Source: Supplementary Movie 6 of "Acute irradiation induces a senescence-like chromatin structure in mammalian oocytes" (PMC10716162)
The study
The authors image chromatin in mouse oocytes at the germinal vesicle stage (before meiosis resumes), comparing young untreated oocytes with gamma-irradiated (5 Gy) and old ones. They follow chromocenters, which are clusters of pericentric heterochromatin rich in major satellite DNA.

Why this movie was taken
It is the young, non-irradiated control for chromocenter tracking. The oocyte is of the SN (surrounded nucleolus) type, a transcriptionally inactive state defined by a rim of chromatin around the nucleolus. It was injected with mRNAs for a TALE-mClover probe binding major satellite DNA (green) and histone H2B-RFP (red, chromatin); overlap looks yellow. Milrinone holds it in meiotic arrest. Top: composite confocal image (40x). Middle: 3D view of tracked chromocenters and their trajectories, one colour each. Bottom: graph of speed (dashed, left axis, µm/s) and cumulative path length (solid, right axis, µm) in matching colours, against time (h:min). Stacks were taken every 5 min for 5 h; no scale bar is visible.

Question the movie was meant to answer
How, if at all, do individual chromocenters move over 5 h in a control SN oocyte, and at what speed and over what path length?

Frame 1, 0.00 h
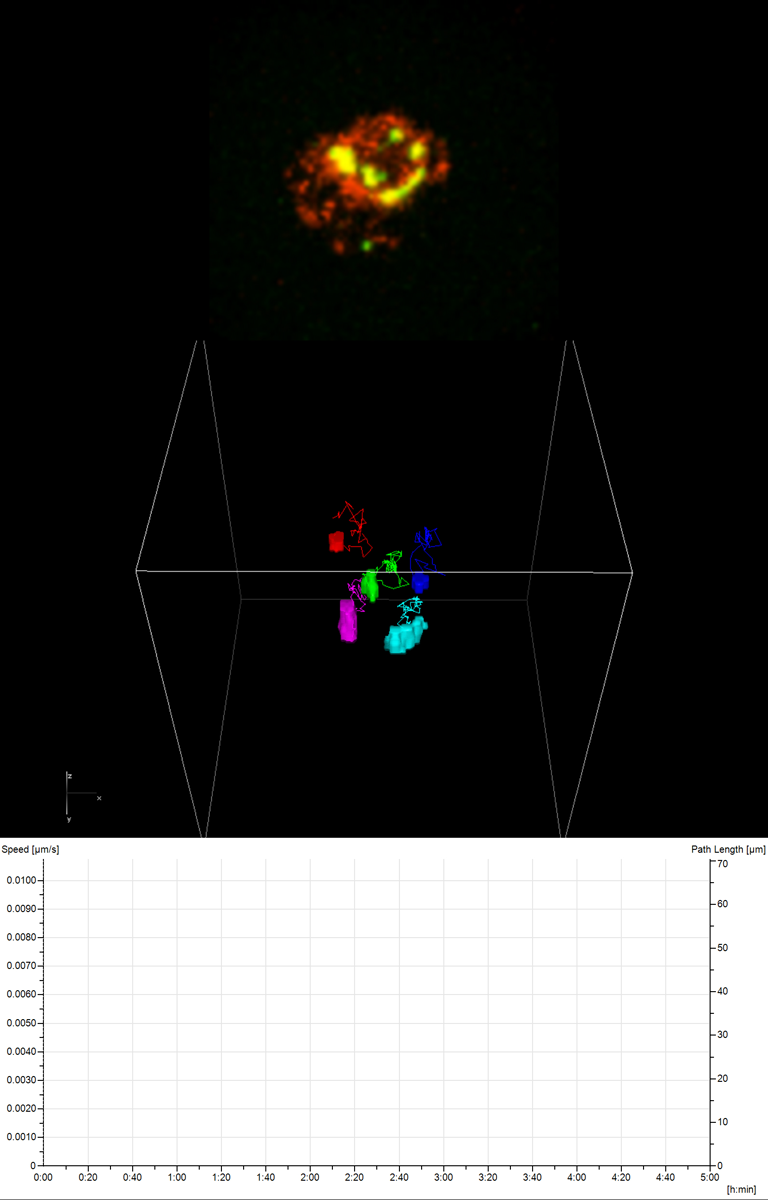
This oocyte is held in prophase I arrest, with its chromatin inside an intact germinal vesicle; milrinone inhibits the phosphodiesterase PDE3A, so cAMP stays high and CDK1 is kept from triggering meiotic resumption. Pericentric major satellite repeats from several chromosomes cluster into chromocenters, which in SN oocytes gather against the nucleolus as transcription shuts down. The H2B signal fits that state: chromatin forms a clumpy mass with strands reaching outward, and the TALE probe marks several large satellite clusters, one stretched into an arc, around a chromatin-poor space that is probably the nucleolus. One small satellite focus lies apart at the chromatin's edge, so not all of this DNA has joined the perinucleolar group.

The experiment asks how far and how fast such clusters move in a young, undamaged oocyte, as a baseline for irradiated and old ones. Five chromocenters are tracked, and the graph is still empty. Their paths, apparently drawn in advance for the whole recording, are jagged and tangled, suggesting local wandering rather than directed transport. Yet all lie mostly to the same side of their starting clusters, so part of the motion may be drift or rotation of the whole nucleus, which in other work is stirred by cytoplasmic actin.

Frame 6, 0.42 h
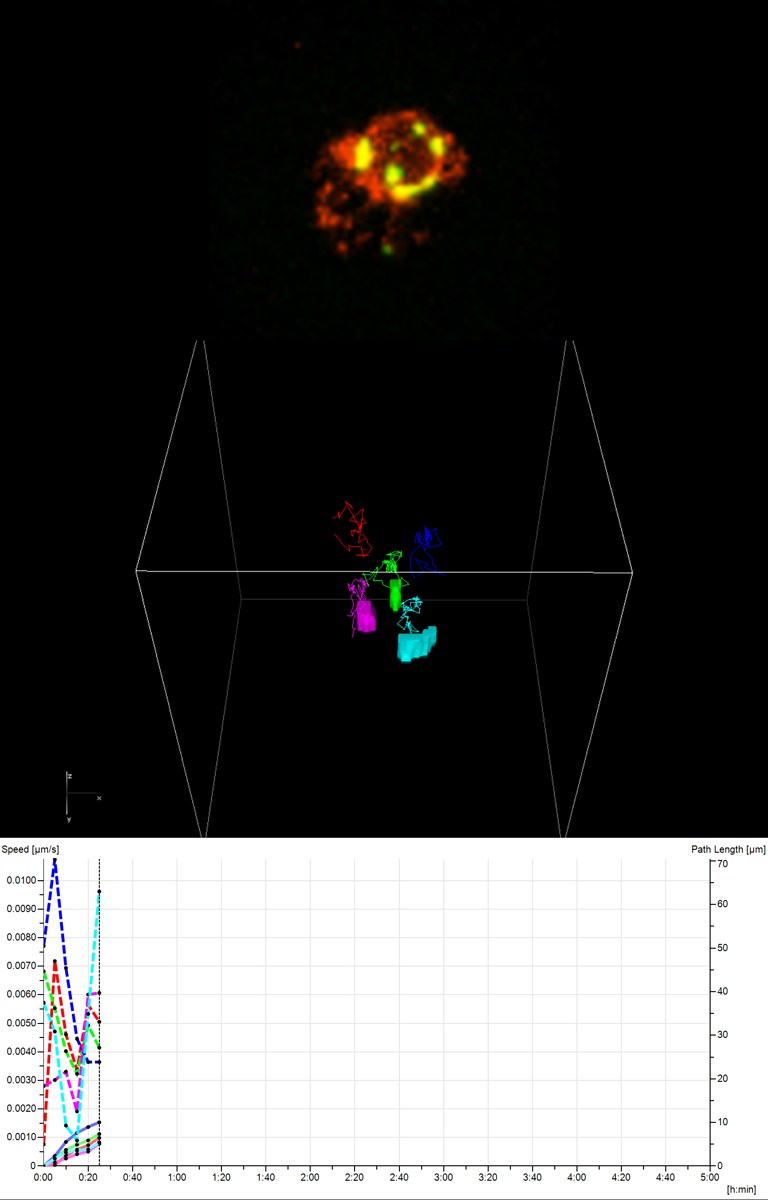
The chromocenters are moving, mostly together, as if the oocyte were carrying its whole germinal vesicle along. The satellite clusters around the nucleolus, the outlying focus and the H2B chromatin all shift in the same direction by similar amounts. One chromocenter also moves on its own: the inner satellite focus, which began with a clear gap on both sides, leaves the large cluster's side and closes on the end of the arc, touching it by 25 min, while the arc and large cluster keep nearly their original spacing. A rigid shift of the nucleus would not do this, so the focus is probably sliding along the nucleolar surface. Contact in this image does not prove fusion, because the two tracked surfaces stay separate in the 3D view. The chromatin now traces a clearer ring around the presumed nucleolus, which could be slight rotation bringing the ring into view rather than new condensation.

Speeds swing between about 0.001 and 0.011 µm/s, and by 25 min the paths have reached only about 5–10 µm. Several tracks slow near 15 min and then speed up, as expected if a shared push on the nucleus, probably from cytoplasmic forces, adds to local wandering. Two tracked surfaces are missing from the 3D view although the main clusters persist in the composite; these look like detection gaps and make their speeds less certain.

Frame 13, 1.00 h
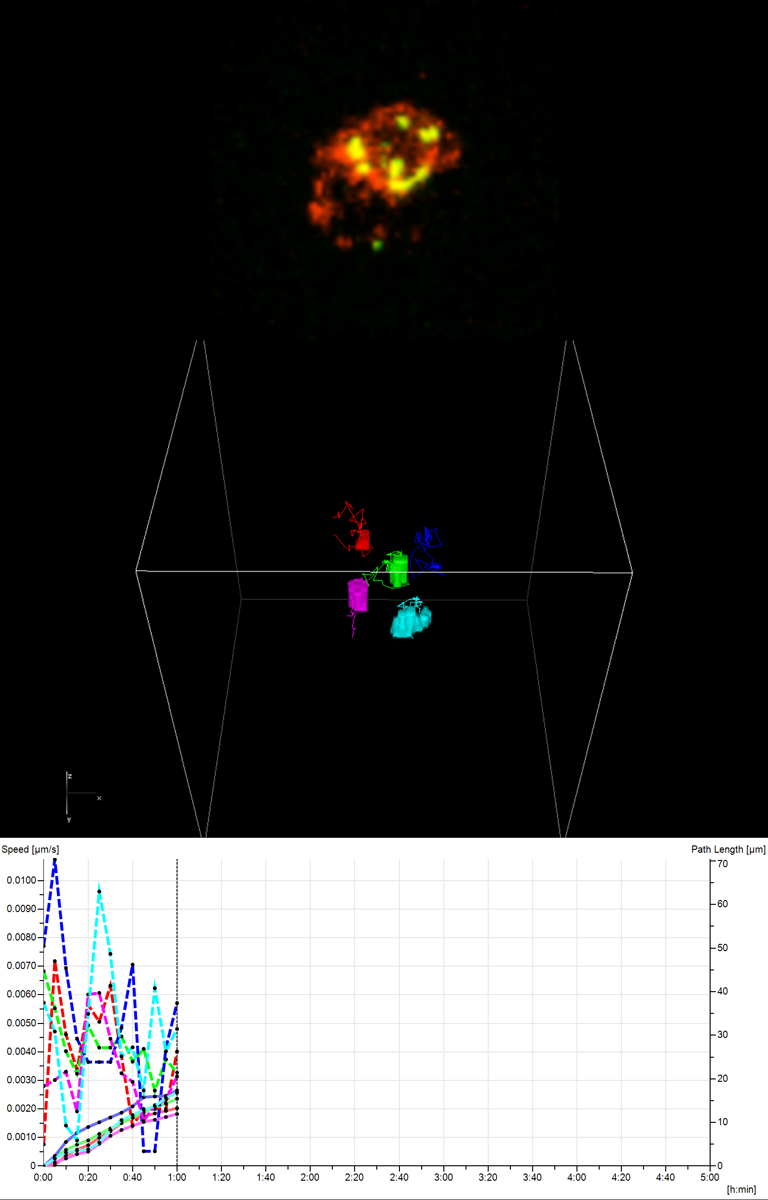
The inner chromocenter has settled against the end of the satellite arc, and a small satellite focus has come away from the large cluster. From about 30 min the inner focus and arc form one bent patch in the composite and remain joined there to 1 h. In the 3D view their surfaces merge only at 30 min, so close contact is better supported than true fusion. The small focus first stands out at the large cluster's edge at 45 min and has a clearer gap by 1 h; splitting is plausible, though tilt could also uncover it. These neighbour exchanges happen while the germinal vesicle keeps carrying the rim clusters, the outlying focus and the H2B ring along: the sideways drift continues to 35 min and then reverses. The tracked surfaces climb together in the 3D view by more than the confocal image shows, so part of the shared shift is probably in depth.

Paths have grown to about 12–18 µm, much longer than the visible shift suggests, which fits back-and-forth jostling plus measurement jitter. Several tracks slow near 40–50 min and pick up by 1 h, though not in step.

At 30 min the arc's surface covered the inner focus and then separated from it again. The arc's speed burst around then may therefore partly reflect segmentation of two touching chromocenters.

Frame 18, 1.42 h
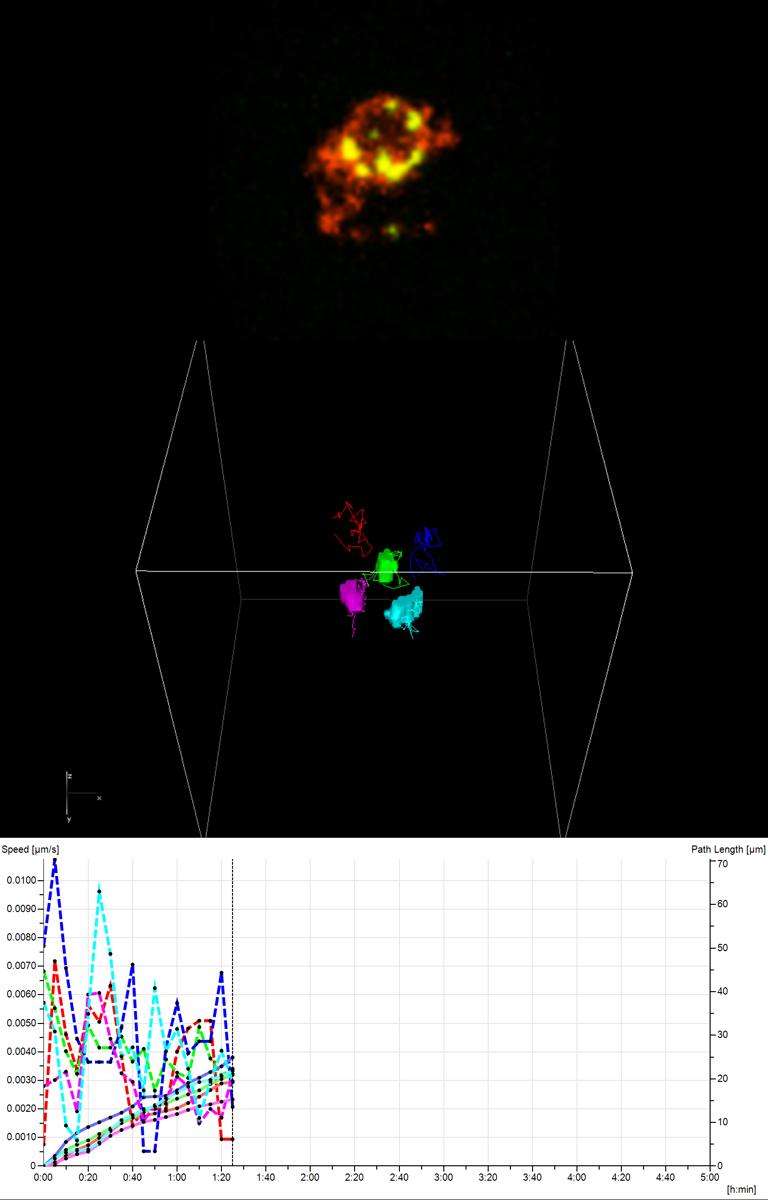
The germinal vesicle carries its chromatin along again, and the rim arrangement changes little. The rim clusters and the outlying satellite focus shift together toward the nucleolar side of the nucleus by a similar amount, the largest movement of this interval. Across that direction they part company: the rim clusters move to one side while the outlying focus creeps the opposite way. Rotation of the germinal vesicle plus drift would explain this, as would local chromatin deformation. Around the presumed nucleolus, the inner focus stays pressed against the arc, and the small focus beside the large cluster stays distinguishable, touching it at times. No cluster leaves the rim, so tethering there probably limits them to small excursions. The H2B ring now looks more open, again compatible with rotation bringing it into view.

Most speeds lie between 0.001 and 0.005 µm/s, with fewer bursts than in the first half hour, and paths reach about 15–25 µm, still far beyond the visible displacement. Two tracks show identical consecutive speeds where their surfaces vanish, suggesting interpolation across gaps; the similar flat pause at 45–50 min, which I counted as slowing, may be partly that too.

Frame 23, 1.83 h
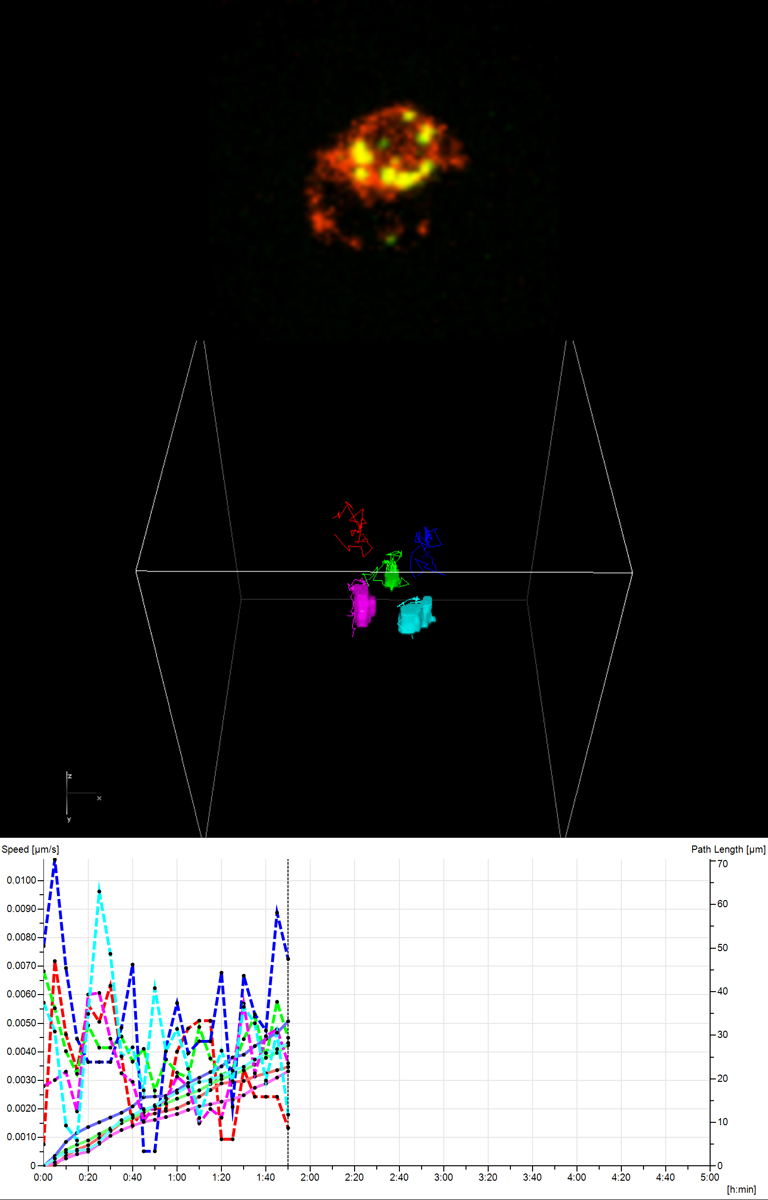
The chromocenters keep fluctuating in place around the presumed nucleolus. The rim clusters rise and fall slightly, then step sideways together in the last five minutes, and three tracked surfaces follow. Their order holds, with no lasting fusion or separation.

The outlying satellite focus behaves more freely: it swings well to one side by 1.50 h while the rim barely moves, then largely returns by 1.75 h. That reversal weakens my earlier idea of steady rotation. Rocking of the germinal vesicle could contribute, but looser local tethering than at the perinucleolar rim is also plausible. The peripheral H2B strand now bounds a clearer chromatin-poor gap, perhaps following the nuclear envelope, though a tilt could expose the same view.

Paths reach about 20–33 µm, far beyond net displacement. One track bursts to nearly 0.009 µm/s just after its briefly detected surface disappears, and another holds a flat speed while its surface is missing, so neither reliably reports chromocenter motion.

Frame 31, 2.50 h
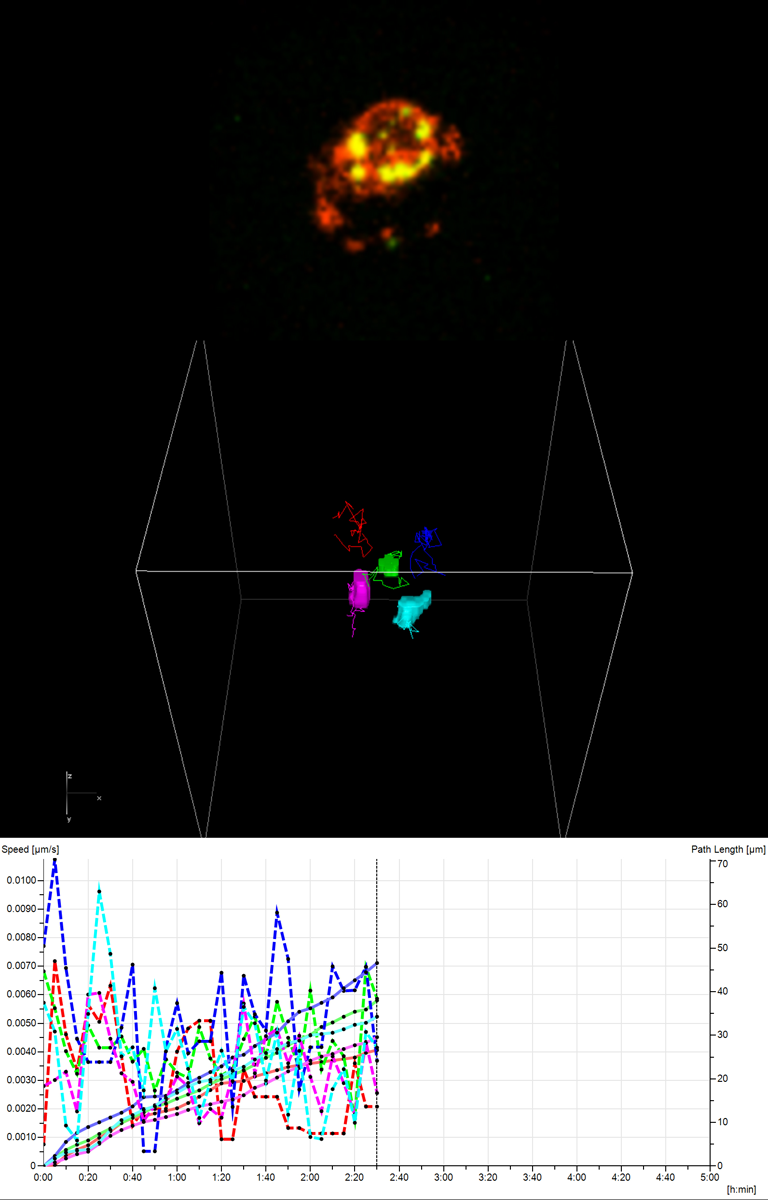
The germinal vesicle mainly bobs while neighbouring chromocenters loosen and close up again along its nucleolar rim. The rim clusters and the outlying satellite focus mostly dip and rise together and end close to where they started, so shared nuclear motion probably accounts for much of this. The focus shows no excursion like its earlier swing, so looser tethering there now has weaker support. From about 2:05 to 2:25 the inner focus mostly stands apart from the arc's end, and by 2:30 it touches it again. The small focus beside the large cluster swings outward over the same period and then comes back, and a rim cluster across the nucleolus intermittently resolves into two. Because several neighbours part and rejoin within about 25 min, reversible contact fits better than permanent fusion, though tilt could contribute. H2B still outlines the presumed nucleolus, as expected for a stable SN state.

Paths have lengthened to about 26–47 µm with little net travel, so the chromocenters remain confined. The longest path belongs to a track whose surface appears only now and then, at 2:00 and 2:20 for example, making it less trustworthy than the continuously detected ones. The inner track's burst to 0.007 µm/s at 2:25 falls as the focus rejoins the arc, but its surface also stretches and then shrinks, so segmentation probably inflates that speed.

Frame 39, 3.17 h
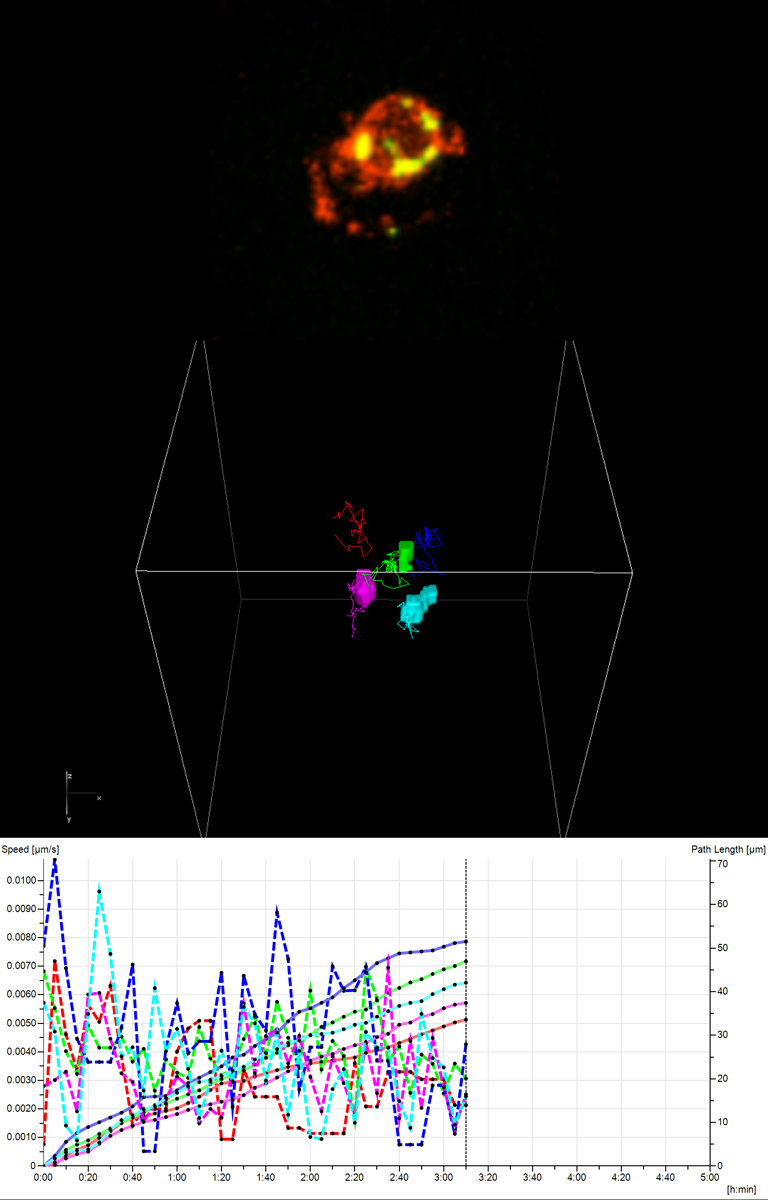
The chromocenters keep jiggling within the SN architecture while the whole germinal vesicle bobs. The rim clusters and outlying satellite focus sink slightly until about 2:50, then rise together past their starting level. The focus rises a little more, narrowing the chromatin-poor gap, so slight tilting or local chromatin deformation probably adds to the shared motion.

Along the rim, two neighbouring foci separate and blend repeatedly and end as one compact cluster, while the arc looks smoother. Because these appearances change between neighbouring time points, tilt or close jostling is more likely than stable fusion.

Paths reach about 33–51 µm. The three chromocenters with detected surfaces add only about 7–10 µm each in 40 min, averaging roughly 0.003–0.004 µm/s despite a brief 0.007 µm/s burst at 2:35, and the visible net shift is far smaller. This supports confined motion. The longest track's flat slow spell at 2:40–2:50 coincides with a missing surface, so it probably reflects interpolation rather than a resting chromocenter.

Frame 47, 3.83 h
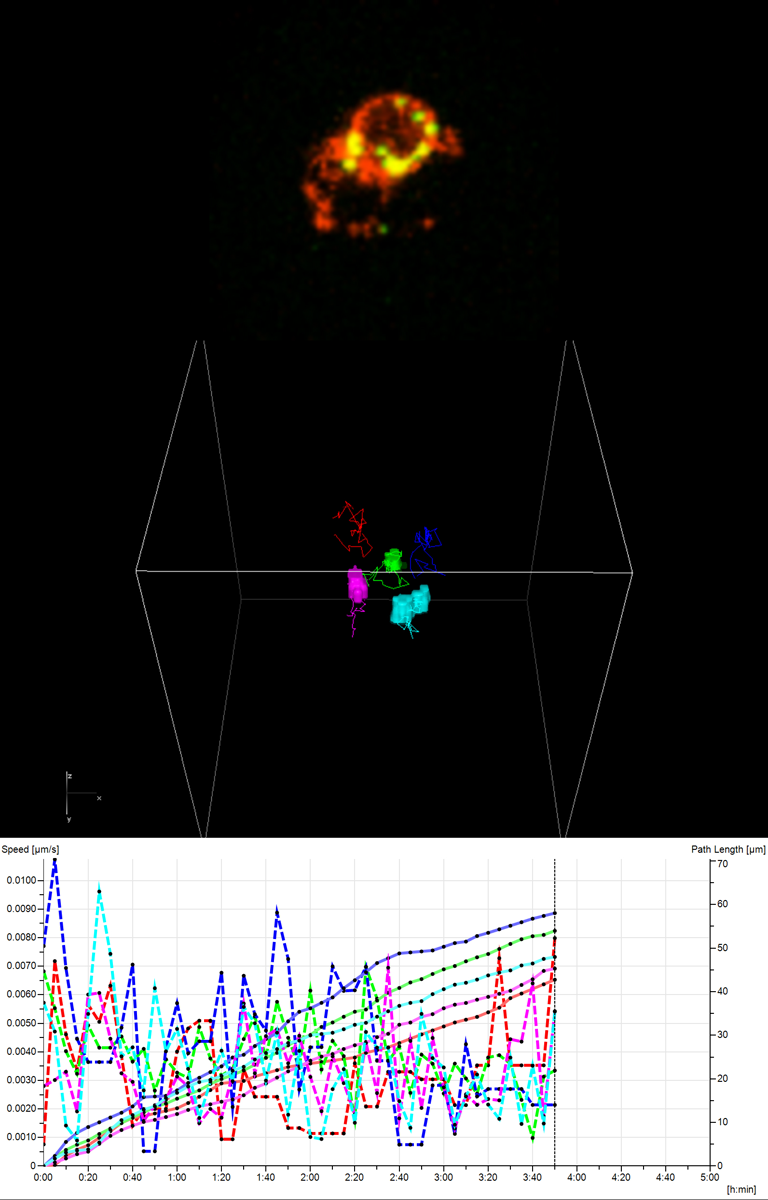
The chromocenters keep exchanging close contacts as the germinal vesicle shifts sideways, back, then sideways again; rim clusters, outlying focus and H2B chromatin share most of that motion. The outlying focus also dips away from the fairly steady rim and then returns, so nuclear drift alone does not explain it; local chromatin flexing or tilt probably contributes.

Across the nucleolus from the large cluster, one rim chromocenter resolves into two distinct foci from about 3:20 and remains double to 3:50. Meanwhile, a dim focus seen over the nucleolus approaches the inner end of the arc and joins its outline by about 3:35. The small focus beside the large cluster stands out again at 3:40–3:50. These look like neighbouring chromocenters loosening at one place and meeting at another, although turning is also plausible because the H2B ring looks more complete. The large cluster's speed rises to about 0.0065 µm/s over the same period, so shape change may inflate its path.

Paths reach about 42–58 µm, adding roughly 6–10 µm each, or 0.003–0.004 µm/s, with little net travel. The longest track's surface is detected only briefly, at 3:15–3:20. The shortest track bursts at 3:25, when its surface briefly returns, making that speed doubtful.

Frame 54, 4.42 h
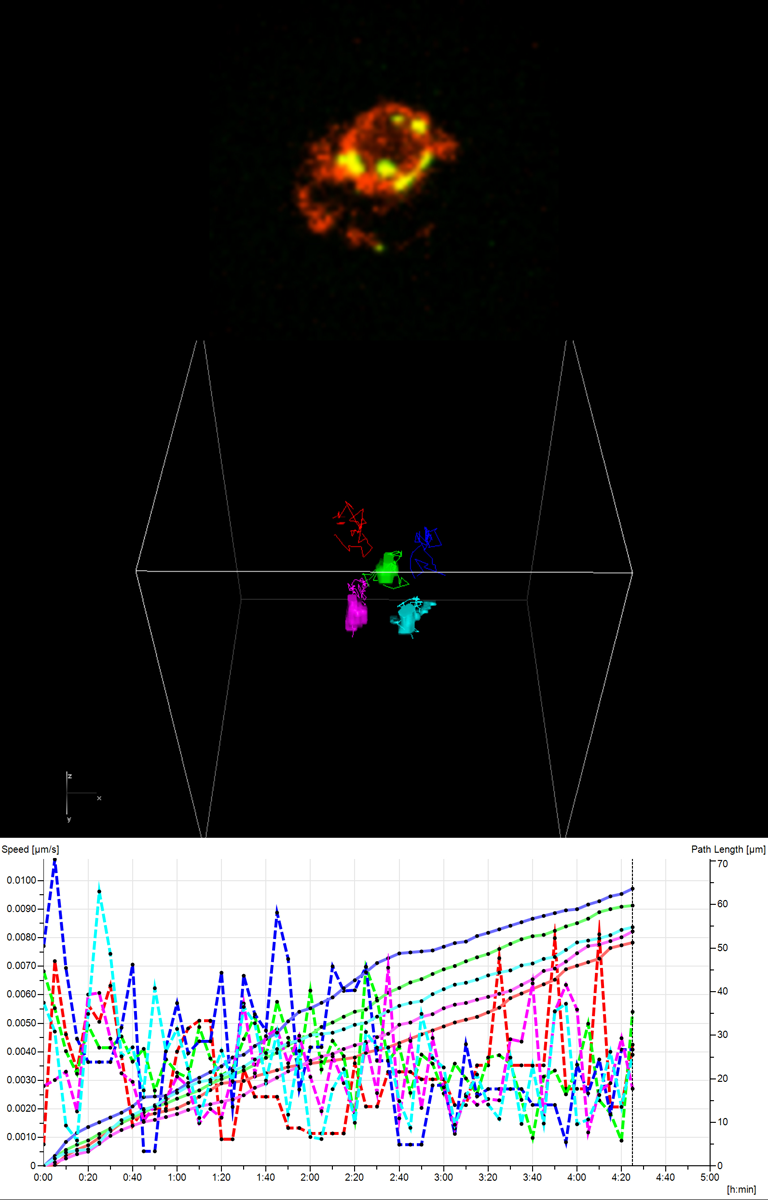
The inner chromocenter comes off the arc while the germinal vesicle carries its chromatin in a steadier drift. The rim clusters and outlying satellite focus move the same way in small steps, the focus slightly farther, and the three detected surfaces also sink. Because this persists over several time points, it resembles slow nuclear displacement more than flicker.

Along the rim, the inner focus blends with the arc at 3:55, then stands apart as a compact body from about 4:10 through 4:25, leaving the arc as a narrow streak. At the same time, the two foci across the nucleolus close into one by about 4:10 and stay single. Splitting in one place and joining in another suits chromocenters that touch and release while tethered to the nucleolar surface; tilt could contribute. H2B signal over the chromatin-poor center does not rise steadily, and nothing suggests the SN state is dissolving.

Paths reach about 51–64 µm, adding 6–9 µm each (roughly 0.003–0.004 µm/s), still well beyond net travel. The shortest track's bursts above 0.008 µm/s at 3:50 and 4:10 occur while its surface is missing, so they are poor evidence of rapid chromocenter motion.

